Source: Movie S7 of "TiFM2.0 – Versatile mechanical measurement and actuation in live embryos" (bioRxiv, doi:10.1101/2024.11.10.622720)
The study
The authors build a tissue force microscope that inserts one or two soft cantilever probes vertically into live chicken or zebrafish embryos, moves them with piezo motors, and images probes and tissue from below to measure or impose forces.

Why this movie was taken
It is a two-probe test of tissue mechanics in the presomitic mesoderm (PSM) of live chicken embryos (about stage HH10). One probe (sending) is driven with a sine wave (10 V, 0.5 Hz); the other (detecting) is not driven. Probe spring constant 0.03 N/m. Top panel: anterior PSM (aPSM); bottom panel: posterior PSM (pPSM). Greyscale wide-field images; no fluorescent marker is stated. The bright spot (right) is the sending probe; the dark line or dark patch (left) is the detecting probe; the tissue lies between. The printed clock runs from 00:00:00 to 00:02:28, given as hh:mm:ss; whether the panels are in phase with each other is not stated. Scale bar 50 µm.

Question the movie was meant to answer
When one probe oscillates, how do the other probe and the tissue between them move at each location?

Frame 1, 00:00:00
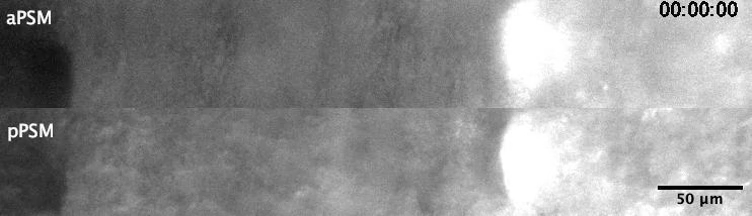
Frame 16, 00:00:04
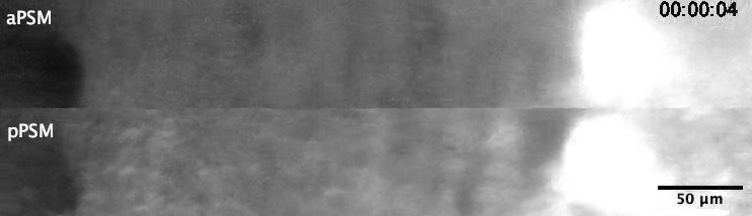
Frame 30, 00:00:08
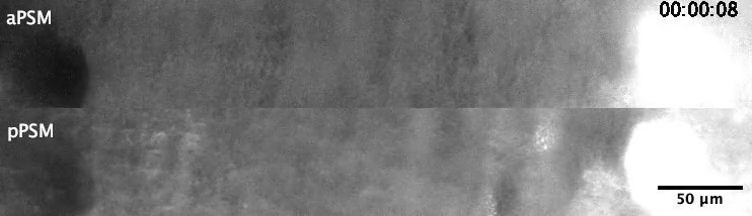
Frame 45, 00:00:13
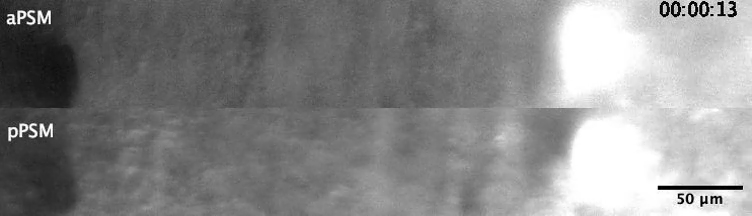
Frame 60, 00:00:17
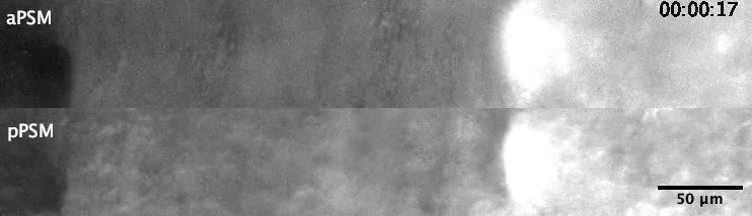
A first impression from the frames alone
Strain concentrates at the two probes, and the middle profile is nearly the same in aPSM and pPSM. Seen: in every stretch the central landmarks ride out almost together (about 26 µm near the detecting probe to about 44 µm farther along), while tissue beside each probe takes most of the extension. Posterior tissue about 12 µm from the detecting probe moves about 26 µm, against 15-16 µm for the probe. The central profile is similar in two regions expected from other work to differ in stiffness. Inference: a shared layer or lateral attachments (epithelium, basement matrix, neural tube) may set the motion, with cells yielding or slipping around each probe. Probe deflection would then report mostly grip and surrounding layers rather than PSM stiffness.

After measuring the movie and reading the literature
Embryo tissue stretches mostly beside the probes
When one probe pulls chick embryo tissue away from another, most of the stretch falls beside the two probes in all 13 stretches measured; models with ordinary uniform tissue can produce this, but so can a stiffer layer, and the movie cannot say which.

When one probe is drawn away from another in the presomitic mesoderm, how is the stretch shared along the tissue? The deciding test for the cause, imaging at known depth relative to the probe tips, cannot be run here, so only the pattern is established.

The pattern is firm. In 13 of 13 stretches, in one anterior and one posterior recording, the middle 190 µm is strained less than half as much as the whole gap: 0.10 against 0.25 in aPSM and 0.10-0.11 against 0.22-0.24 in pPSM. Tissue 15 µm from the passive probe moves 25 µm, while the probe moves only 11-14 µm. The middle is not rigid but has a gentle gradient, and the regions agree to about 6 µm where tracking is good. A synthetic stretch was recovered to within 2 µm. aPSM has low contrast, and its near-probe details vary with window size.

In Movie S1 the middle is again below average in 8 of 8 steps, though one posterior step is nearly even (0.93), and there the two regions differ. Likeness of the regions is therefore not general.

The first reader proposed a shared layer or side attachments, with yielding at the probes. Neither is required. A uniform bonded strip seen 30 µm below the tips fits to 2-3 µm, and a uniform fluid in figure 7B shows material near a nearly still probe moving several times farther than it (one kymograph by eye). Motion is imposed, so modulus drops out of such a profile, and similar curves are no evidence of a layer. But neither is excluded. A layer three times stiffer fits slightly better (1.5-2.1 µm), no more than a narrower plate does. If the focus is at mid-probe depth, bonded tissue misses by about 9 µm and a softened sleeve does better, at 5-6 µm. Probe depth, strip width and plane were my choices. I put ordinary bonded mechanics at 55%, and a layer and yielding at 20% each.

The paper plots the kymographs (figure 7H), reports tears and tension build-up at aPSM probes (figure 2A), and warns that probe force mixes several sources; it gives no profile, and figure S1 adds none. The nearest known work, PMC3212891, mapped displacement round one soft probe in HH10 chick embryos and fitted bonded finite elements. What remains new is a two-probe profile for two PSM sites.

Labelled nuclei imaged at several depths would separate the readings: in bonded tissue the sharp step at the passive probe appears only below the tip, whereas slip or yielding puts it at probe depth. A real pattern, with a likely ordinary cause and modest interest.

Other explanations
(a) A stiffer shared layer or side attachments (first reader), about 20%. FOR: in a 300-µm free-sided strip a layer 3 times stiffer fits slightly better than none (RMS 2.1 aPSM, 1.5 pPSM, against 3.1 and 2.1); the paper notes close links to the neural tube. AGAINST: a 10-fold layer fits worse at most planes below the tip and in a wide sheet transmits too little; the gain from x3 equals that from a narrower plate (2.1/1.5), so it is not diagnostic. My earlier statement that a stiff layer worsens the fit held only for the x10 layer and is withdrawn as a general claim.

(b) Yielding, tearing or slip round the probes, about 20%. FOR: if the focus lies at mid-probe depth, a 10-fold softer sleeve fits better (4.6/6.0 µm) than bonded tissue (9.1/9.3 µm); figure 2A shows micro-tears at aPSM probes under larger, stiffer pulls; aPSM has the lower ratio here and in S1. AGAINST: still worse than bonded tissue seen below the tip; pPSM returns each cycle; no pPSM tears in figure 2A. Phase lag was not informative.

(c) Tracking artefact of the moving glow, under 5% (synthetic test, kymographs).

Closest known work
Nearest, opened (passages): PMC3212891. Same: HH10 chick embryo, soft probe of similar stiffness pulled in plane along the axis, tissue displacements mapped and fitted by bonded finite elements, with slippage explicitly neglected. Differs: one micropipette, 2D regions, short-term static pull. Left as new: a two-probe displacement profile in aPSM and pPSM with the share of strain in the middle.

PMC11466625 (opened, passages): axis pulling extends PSM and lateral tissue, so tissues are shear-coupled; no profile between probes.

PMC12633790 and PMC6479902: abstracts only, context. Searches in checks found no such two-probe profile; coverage is open PubMed Central only.

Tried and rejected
1. Whole-band spline registration: usable in pPSM, failed in aPSM (correlation 0.36).
2. 2D bonded sheets: too little motion near the detecting probe.
3. 3D fixed base: far too little.
4. Wide sheets: RMS 5-9 µm.
5. Stiff layer: x10 worse, x3 slightly better, so not rejected.
6. Soft sleeve: better only at probe depth, not rejected.
7. Strip without passive probe: RMS 11-18 µm, rejected.
8. Deeper probes (90 µm): RMS 7-10 µm at all planes tried, up to 10 µm below the tip.
9. Phase lag as a slip test: not informative.
10. Movies S5, S6: single probe.

